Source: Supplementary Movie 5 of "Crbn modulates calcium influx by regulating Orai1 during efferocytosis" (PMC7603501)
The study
The authors ask whether and how Crbn (cereblon), the substrate acceptor of an E3 ubiquitin ligase, affects efferocytosis, the uptake of apoptotic cells by phagocytes, and whether calcium entry is involved. They compare cells from wild-type and Crbn-/- mice.

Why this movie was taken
It is part of a test of YM-58483, an inhibitor of CRAC calcium channels. All cells here are living Crbn-/- mouse bone marrow-derived macrophages. Top row: DMSO (vehicle); bottom row: 10 µM YM-58483. Left column: CellTracker alone (green, labels the macrophages); right column: CellTracker merged with Cy3 (red, labels the beads). The targets are 6 µm beads coated with phosphatidylserine (PS), standing in for apoptotic cells. Time-lapse confocal imaging began immediately after bead addition; the methods state one image every 20 s for 30 min. No clock or scale bar is visible in the supplied frames, and the exact time span of this file is not confirmed.

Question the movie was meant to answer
In Crbn-/- macrophages, how does engulfment of PS beads, in particular the time needed for the phagocytic cup to close, compare with and without the CRAC channel inhibitor?

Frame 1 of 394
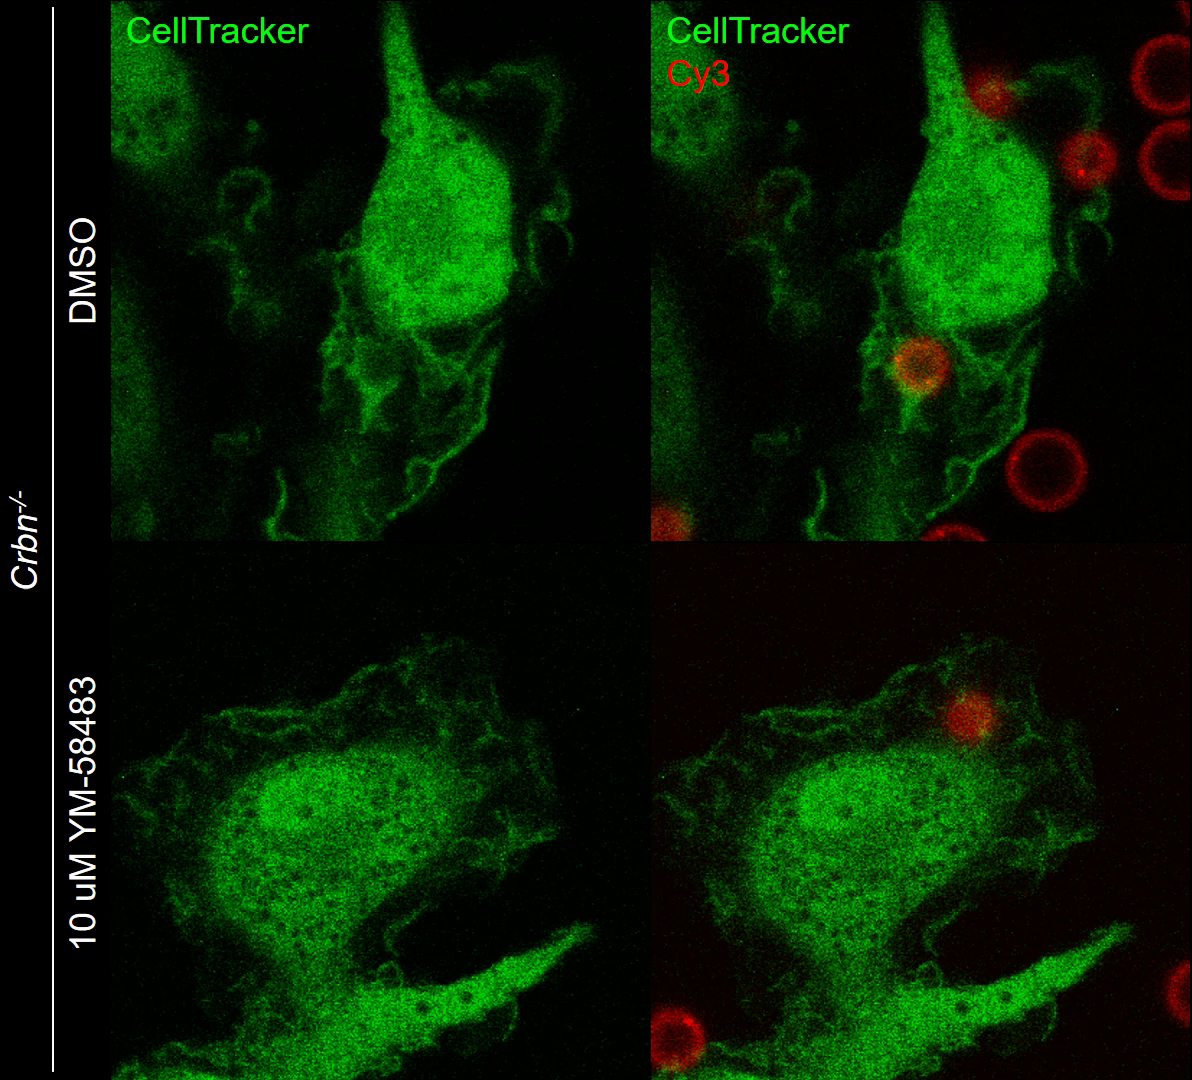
These bone marrow-derived macrophages clear dying cells by recognising phosphatidylserine, which the 6 µm beads display as a stand-in for an apoptotic surface. In other work, PS receptors and bridging molecules signal through Rac to actin, which pushes membrane up around the target as a cup until its rim fuses and seals a phagosome. Calcium can feed into this process: emptying of the ER store activates STIM, which opens Orai (CRAC) channels in the plasma membrane. YM-58483 blocks that entry, so the movie asks whether Crbn-/- cells need it to close the cup on time.

Both macrophages are at the searching and first-contact stage. CellTracker fills a thick cell body and thin, folded sheets around it, probably actin-driven ruffles, and the inhibited cell has them too, so the drug has not abolished protrusion at the outset. In DMSO, beads lie against or beside these sheets, and one overlaps the ruffles next to the cell body; in YM-58483, one bead overlaps the ruffled margin. Neither overlapping bead leaves a clear bead-shaped void bounded by a CellTracker rim, so I see no definite cup. They appear as small filled discs, cut away from their equators, and may simply rest above the sheets.

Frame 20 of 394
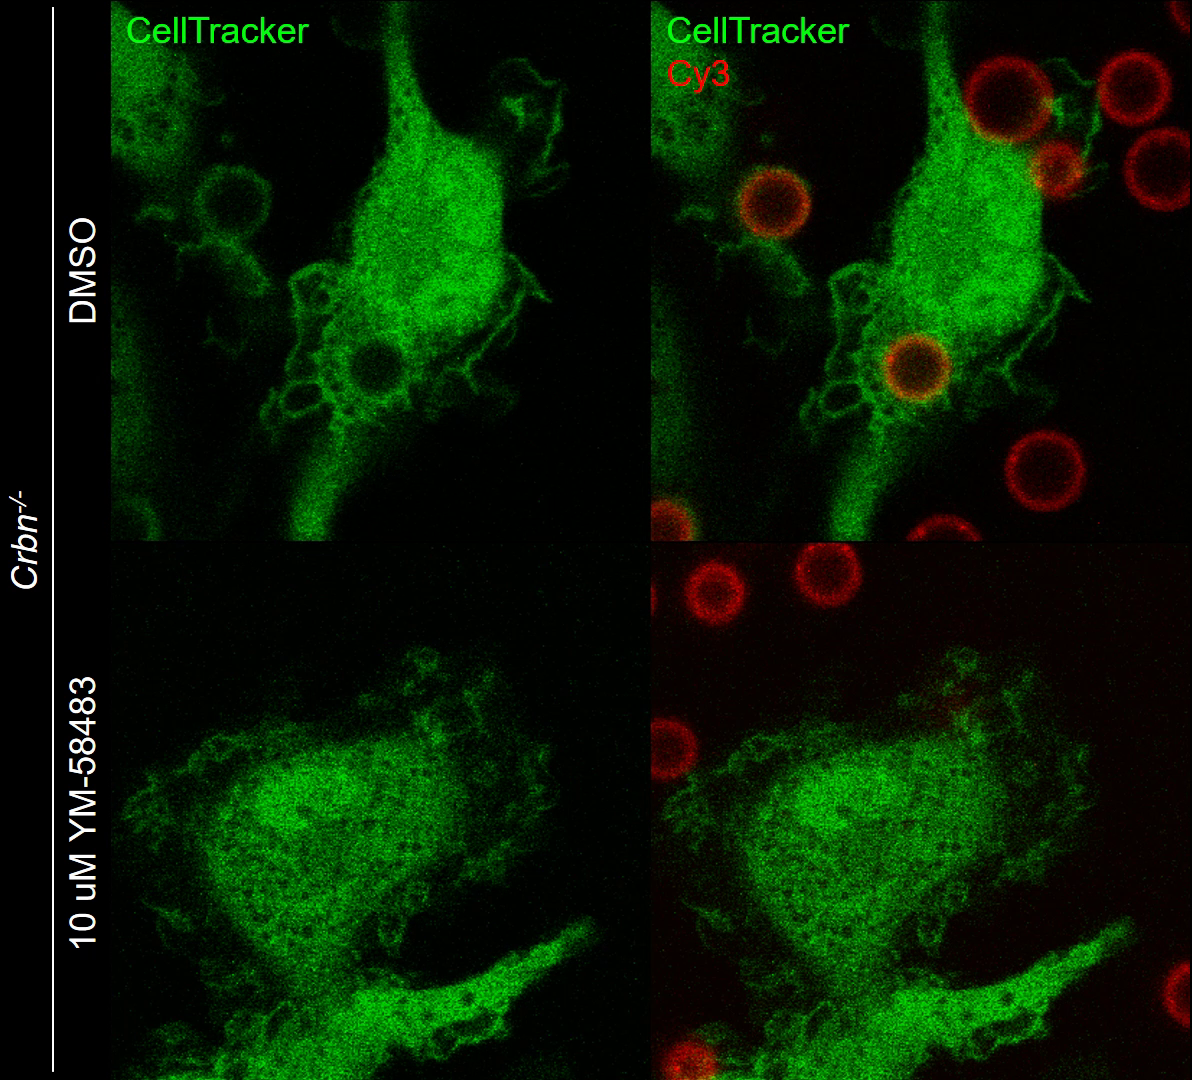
The DMSO macrophage is now taking in beads. The bead below its cell body sits in a round void in the CellTracker signal, rimmed by cytoplasm. Its Cy3 outline has widened from a small disc to a near-equatorial ring while a free bead nearby kept its size, so the bead probably sank into the cell rather than the focus shifting. The earlier overlap therefore looks like the start of uptake. A second bead, off to the side, has come into the plane where a curled ruffle had been, and a thin CellTracker ring now surrounds it; free beads lack this ring, which argues against Cy3 bleed-through. Actin-driven membrane is probably zippering along PS here, but one optical section cannot show whether either cup has sealed. Beads touching the cell's upper flank remain unwrapped.

In YM-58483, ruffles still remodel, but the overlapping bead fades from the plane without leaving a void. It may have lifted away or moved in depth, so this is not yet evidence of a block.

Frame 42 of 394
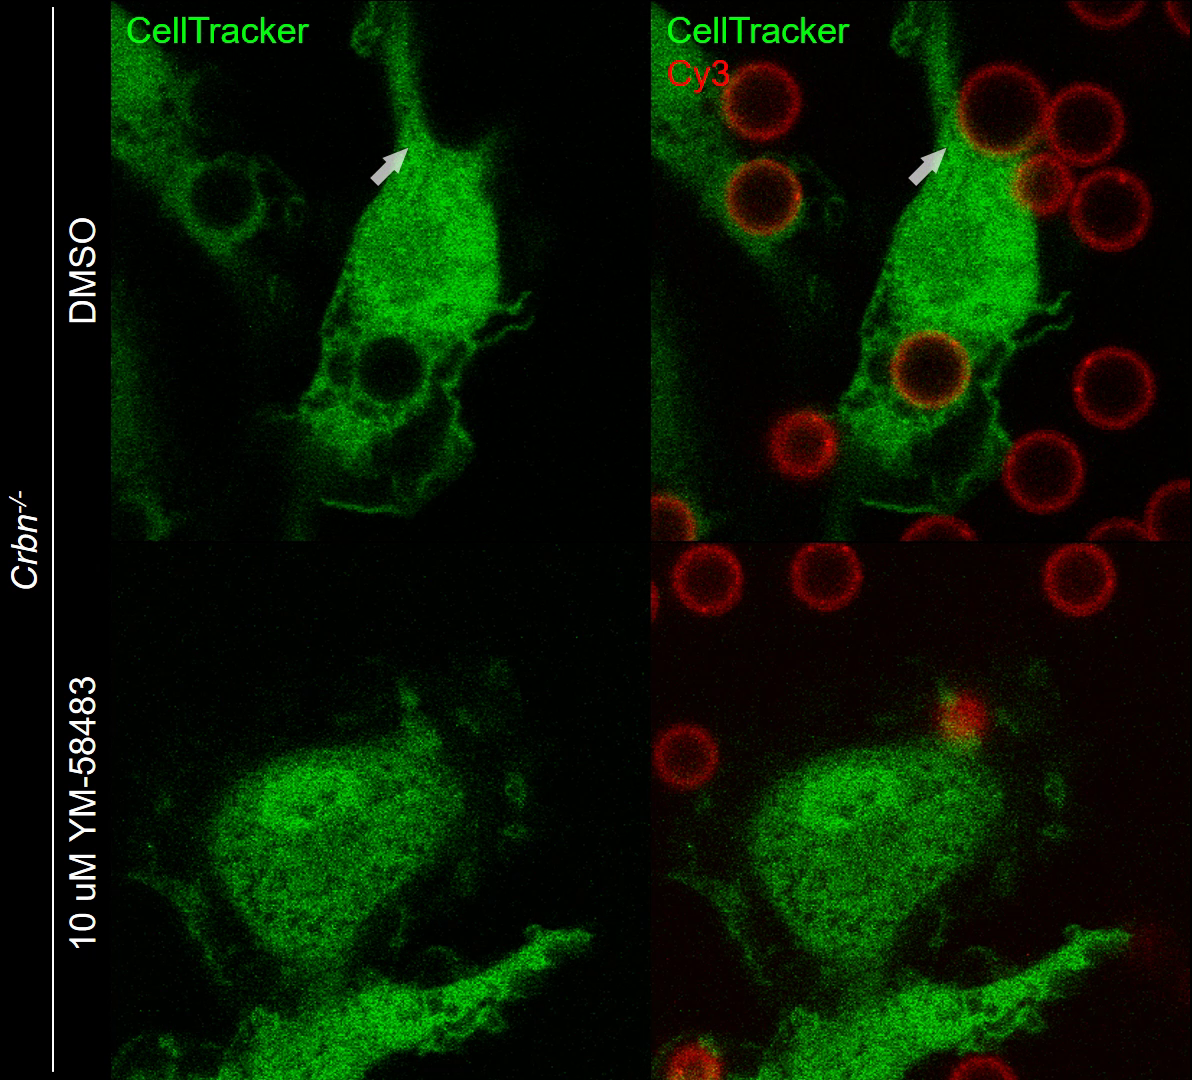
The DMSO macrophage is starting a cup on its upper flank, where the authors' arrow now points. Cytoplasm there curves into a concave seat beneath the large bead, with a shoulder rising along its far side, while the outer half stays bare. PS receptor engagement is probably driving local actin growth here. Lower down, cytoplasm surrounds the earlier bead at its equator, consistent with uptake, though sealing above and below is unseen. Nearby, tangled ruffles give way to denser cytoplasm and a broad, thin sheet sweeps outward, so protrusion continues during uptake. The side bead now lies in a thicker rim continuous with the neighbouring macrophage, making that cell its likely phagocyte.

In YM-58483, a bead reappears at the upper margin against a small CellTracker-filled protrusion, without a void or encircling rim: contact, not yet a cup. Its surrounding ruffles thin out, but free beads enlarge slightly, so a focal shift may contribute. Closure times cannot yet be compared.

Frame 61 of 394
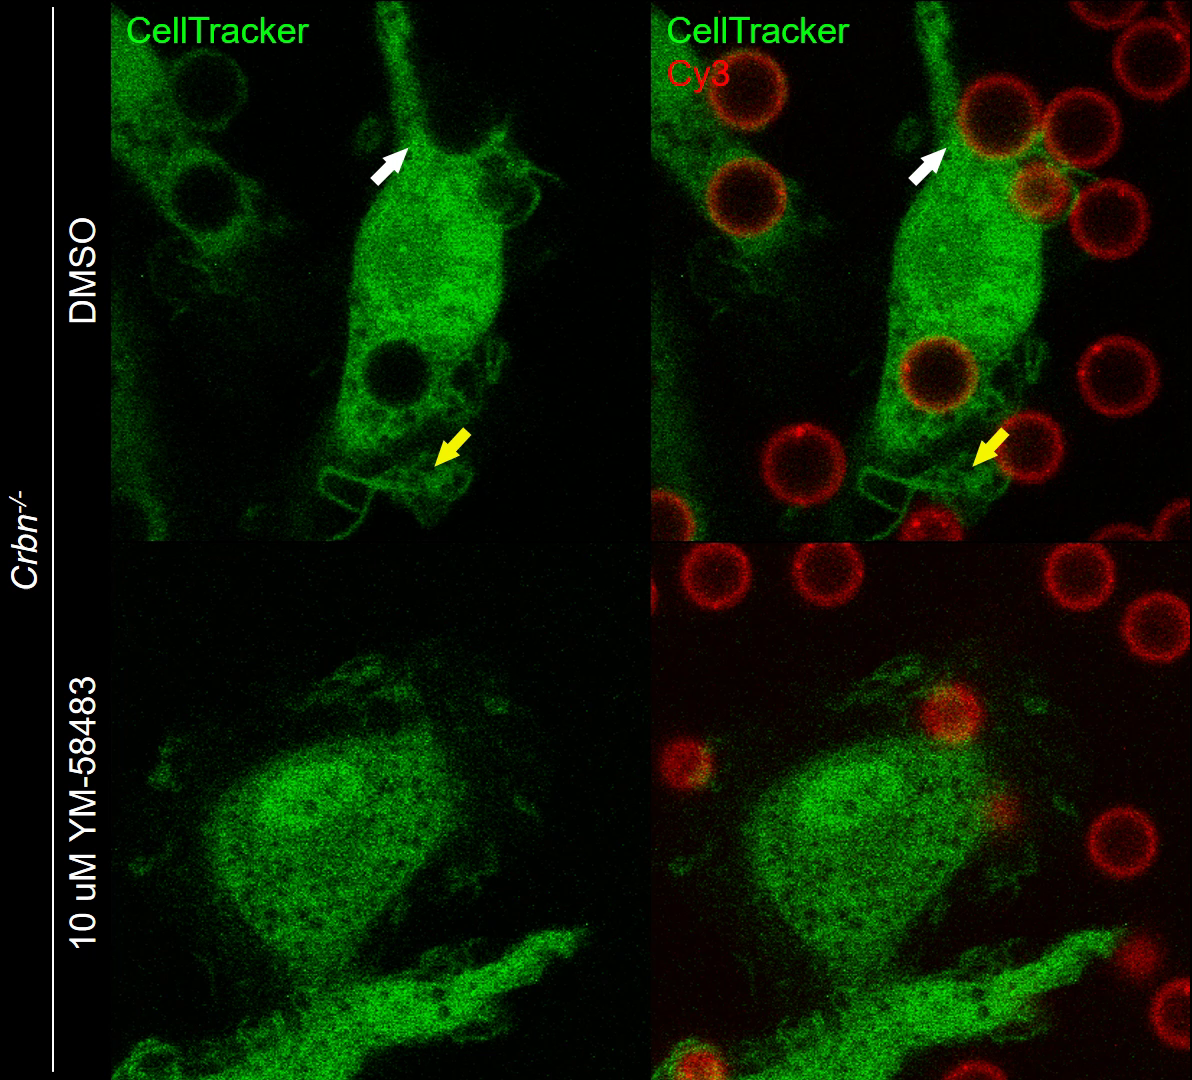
The DMSO macrophage now works on several PS beads at once, so local actin programmes probably run in parallel. Its upper-flank cup is still open: cytoplasm cradles the large bead between the stalk and the shoulder, but the bead's outer side stays bare. Just below, fine CellTracker-filled sheets have risen and curled around the smaller bead that was previously unwrapped, outlining a new cup. At the lower margin, the broad sheet folds into a compact tangle, where the second arrow points, and two beads meet it: one shifts in from the flank, and another appears beneath the tangle as a blurred disc. Both are contacts, perhaps captures, without a cup yet. The earlier bead stays embedded as the cytoplasm around it becomes smoother. In the neighbouring macrophage, a second bead gains a thin CellTracker rim.

The YM-58483 macrophage again extends ruffles along its upper margin, so their earlier thinning was not lasting loss of protrusion. Strands now arch beyond the bead there, and more beads come into the plane at its flanks, yet none sits in a clear void. Contact persists without a visible cup, although these off-equator sections could miss one.

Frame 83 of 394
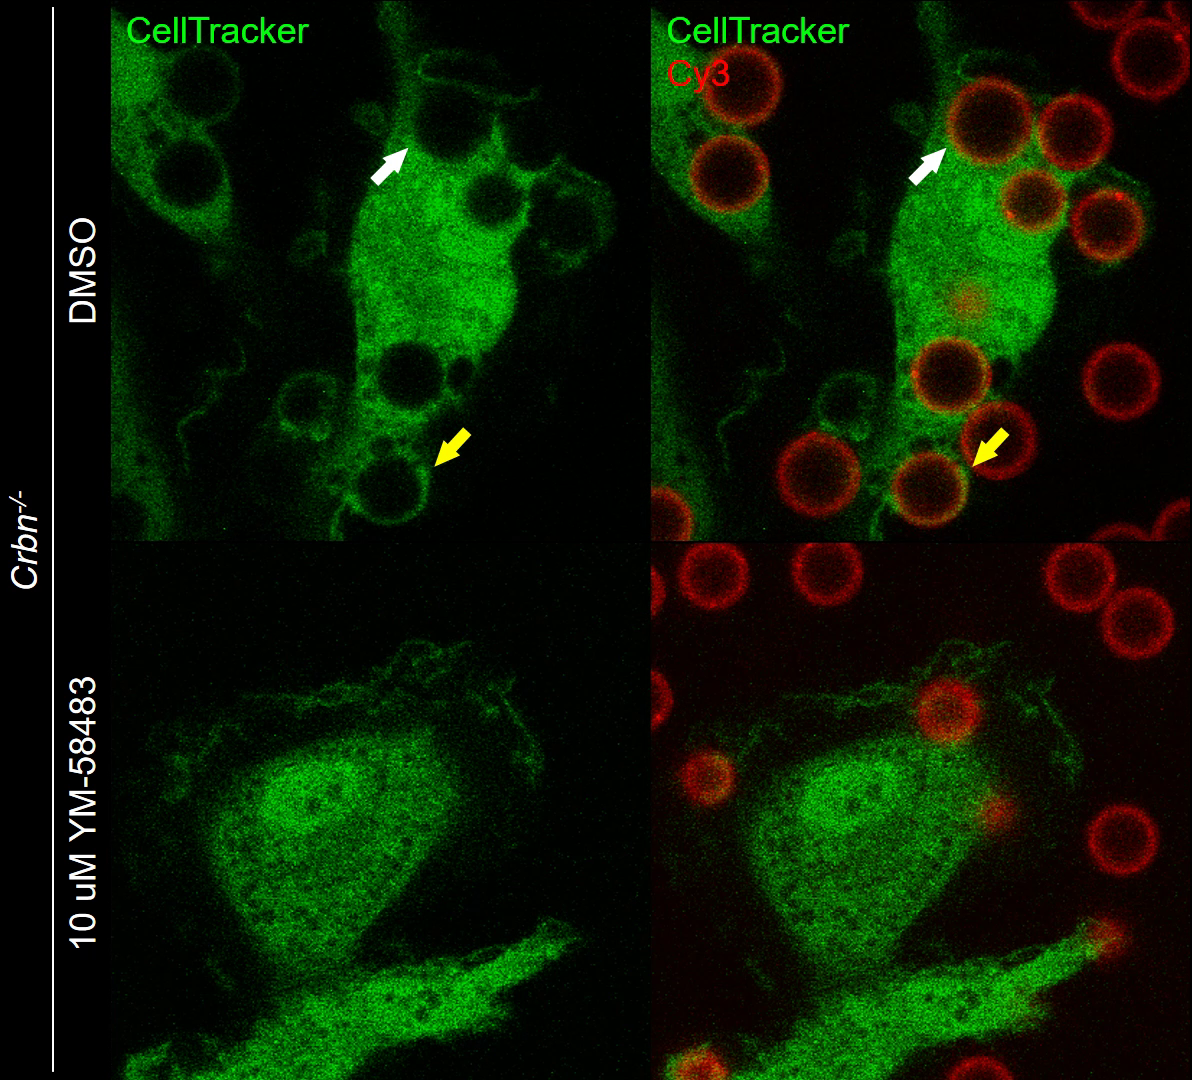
The DMSO macrophage is turning several contacts into cups, and quickly. Of the two beads that met the lower-margin tangle, the one beneath it is captured: the tangled sheets give way to a cytoplasmic seat, the bead rises toward the cell body, and thin arms extend along it until a CellTracker rim surrounds it in this plane, within about 1.7 min. The other bead comes to lie against the flank beside it but stays bare outside. Actin-driven membrane is probably advancing receptor by receptor over PS. On the upper flank, the smaller bead now lies in a clear void, its Cy3 outline widened from disc to ring, so it has sunk into the cell. Above it, a thin sheet has arched from the stalk across the large bead's bare side, but it stands off the surface, so that cup is closing rather than proven sealed. A loose veil also surrounds a third bead nearby. A CellTracker ring holding no bead suggests that ruffles curl without a target too.

In YM-58483, ruffles join into a longer arc, but the beads inside it still lack voids. Protrusion therefore persists without visible wrapping, though these beads remain off-equator.

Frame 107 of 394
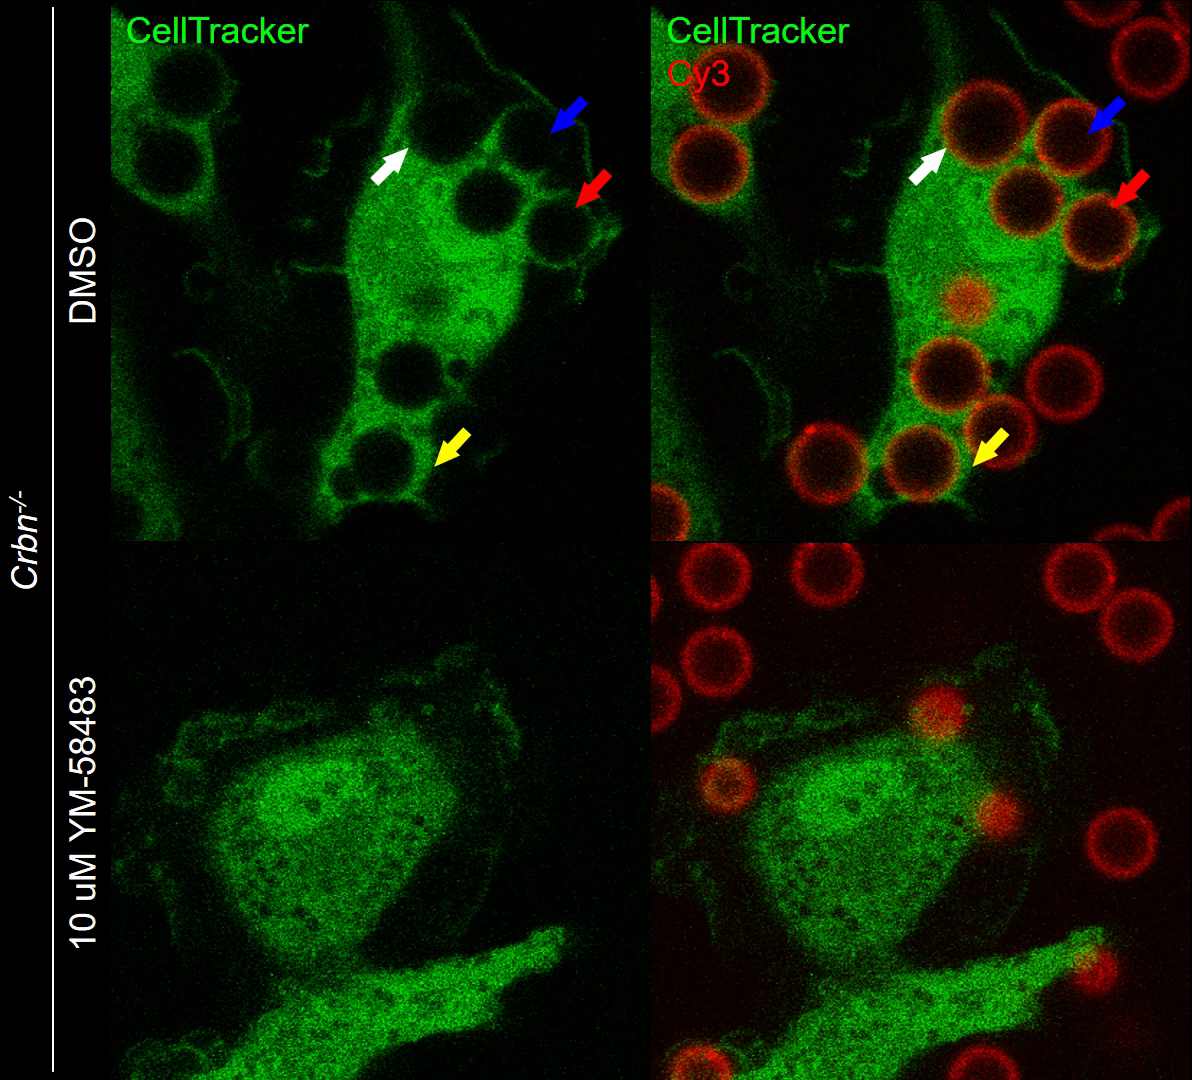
The DMSO macrophage is drawing wrapped beads deeper while opening new cups. At its lower margin, the thin rim around the captured bead thickens into continuous cytoplasm, so closure around this equator was followed by cytoplasm flowing in, though the poles are unseen. Small CellTracker-free vacuoles beside it lack Cy3, perhaps macropinosomes from ruffling. On the upper flank, the smaller bead is now deeply embedded. The loose veil around the third bead has tightened into a fitted rim on a cytoplasmic base, probably as PS receptors engage, while the bead between it and the large one gains a seat but stays bare outside. The large bead's cup remains open: the sheet I read as closing it has moved outward, so that reading was premature. A bead over or under the cell body is also displacing cytoplasm.

In YM-58483, a faint CellTracker loop curls around one flank bead, possibly early wrapping, but no clear void forms at any bead. Ruffling thus persists without visible engulfment.

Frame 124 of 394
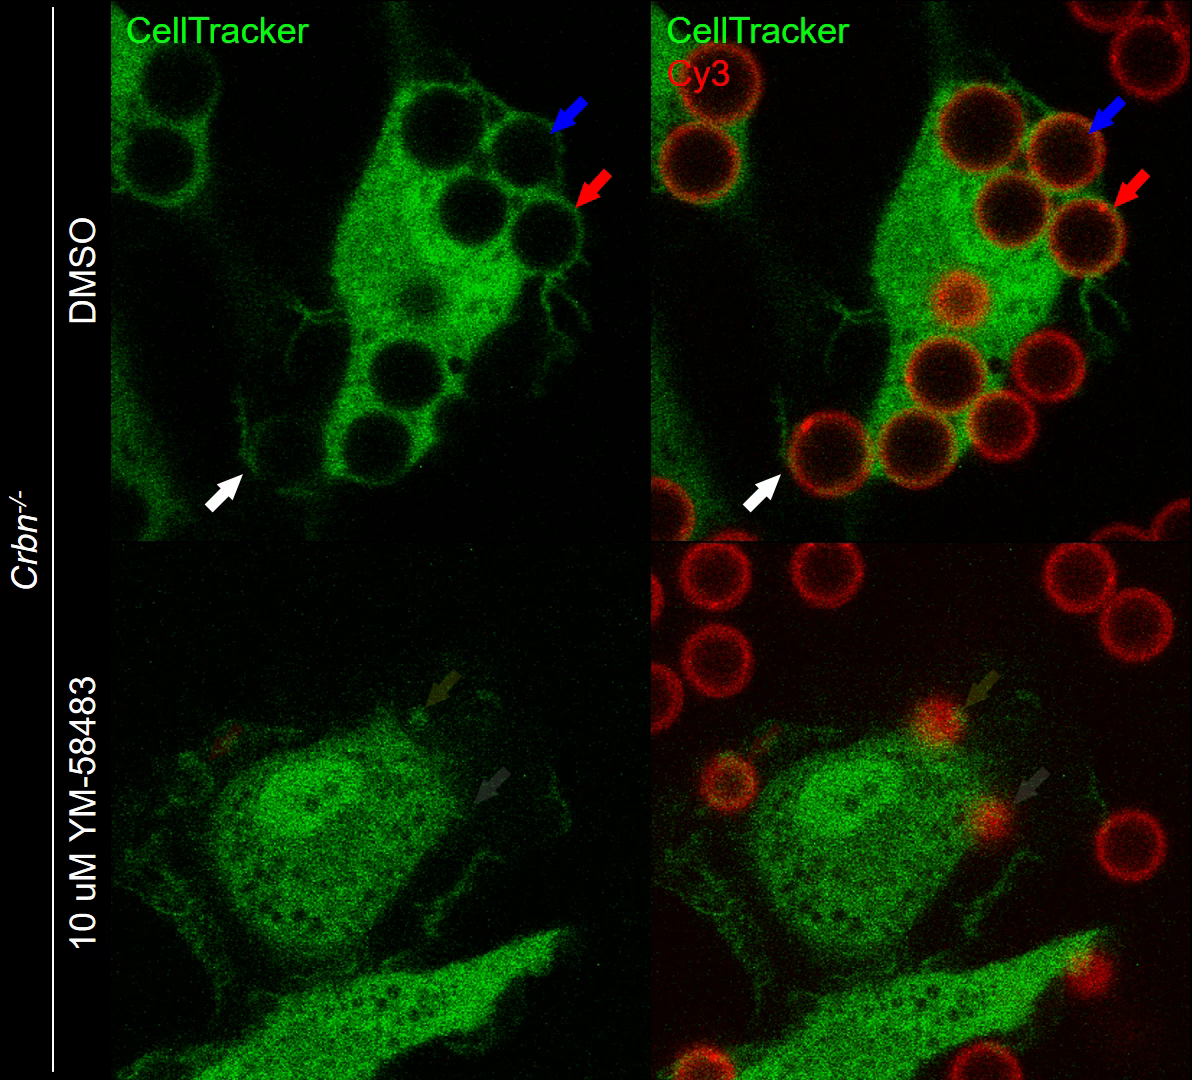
The DMSO macrophage is completing several wraps along its upper flank. Membrane that stood off the large bead has drawn in, so cytoplasm and a thin outer CellTracker layer now surround its whole equator. The two beads beside it have gained continuous rims, the outermost first, probably as actin extends the cup lips over PS and then contracts them; sealing above and below remains unseen. The authors' arrows vanish from the large bead and from the lower-margin bead, whose rim was already complete in this plane, so they probably score both cups as closed, after about 6 and 5 min of marking on the stated 20 s schedule. Beside that bead a vacuole shrinks from view, as a macropinosome losing fluid or leaving the plane would. On the opposite flank, a ruffle loops out and collapses without a target, while a newly marked bead gains a faint partial rim, the start of another cup.

In YM-58483, authors' arrows begin to mark beads at the upper margin and both flanks, beads the cell has touched since several minutes earlier. A small protrusion touches one, and ruffles rearrange, but no bead lies in a clear void.

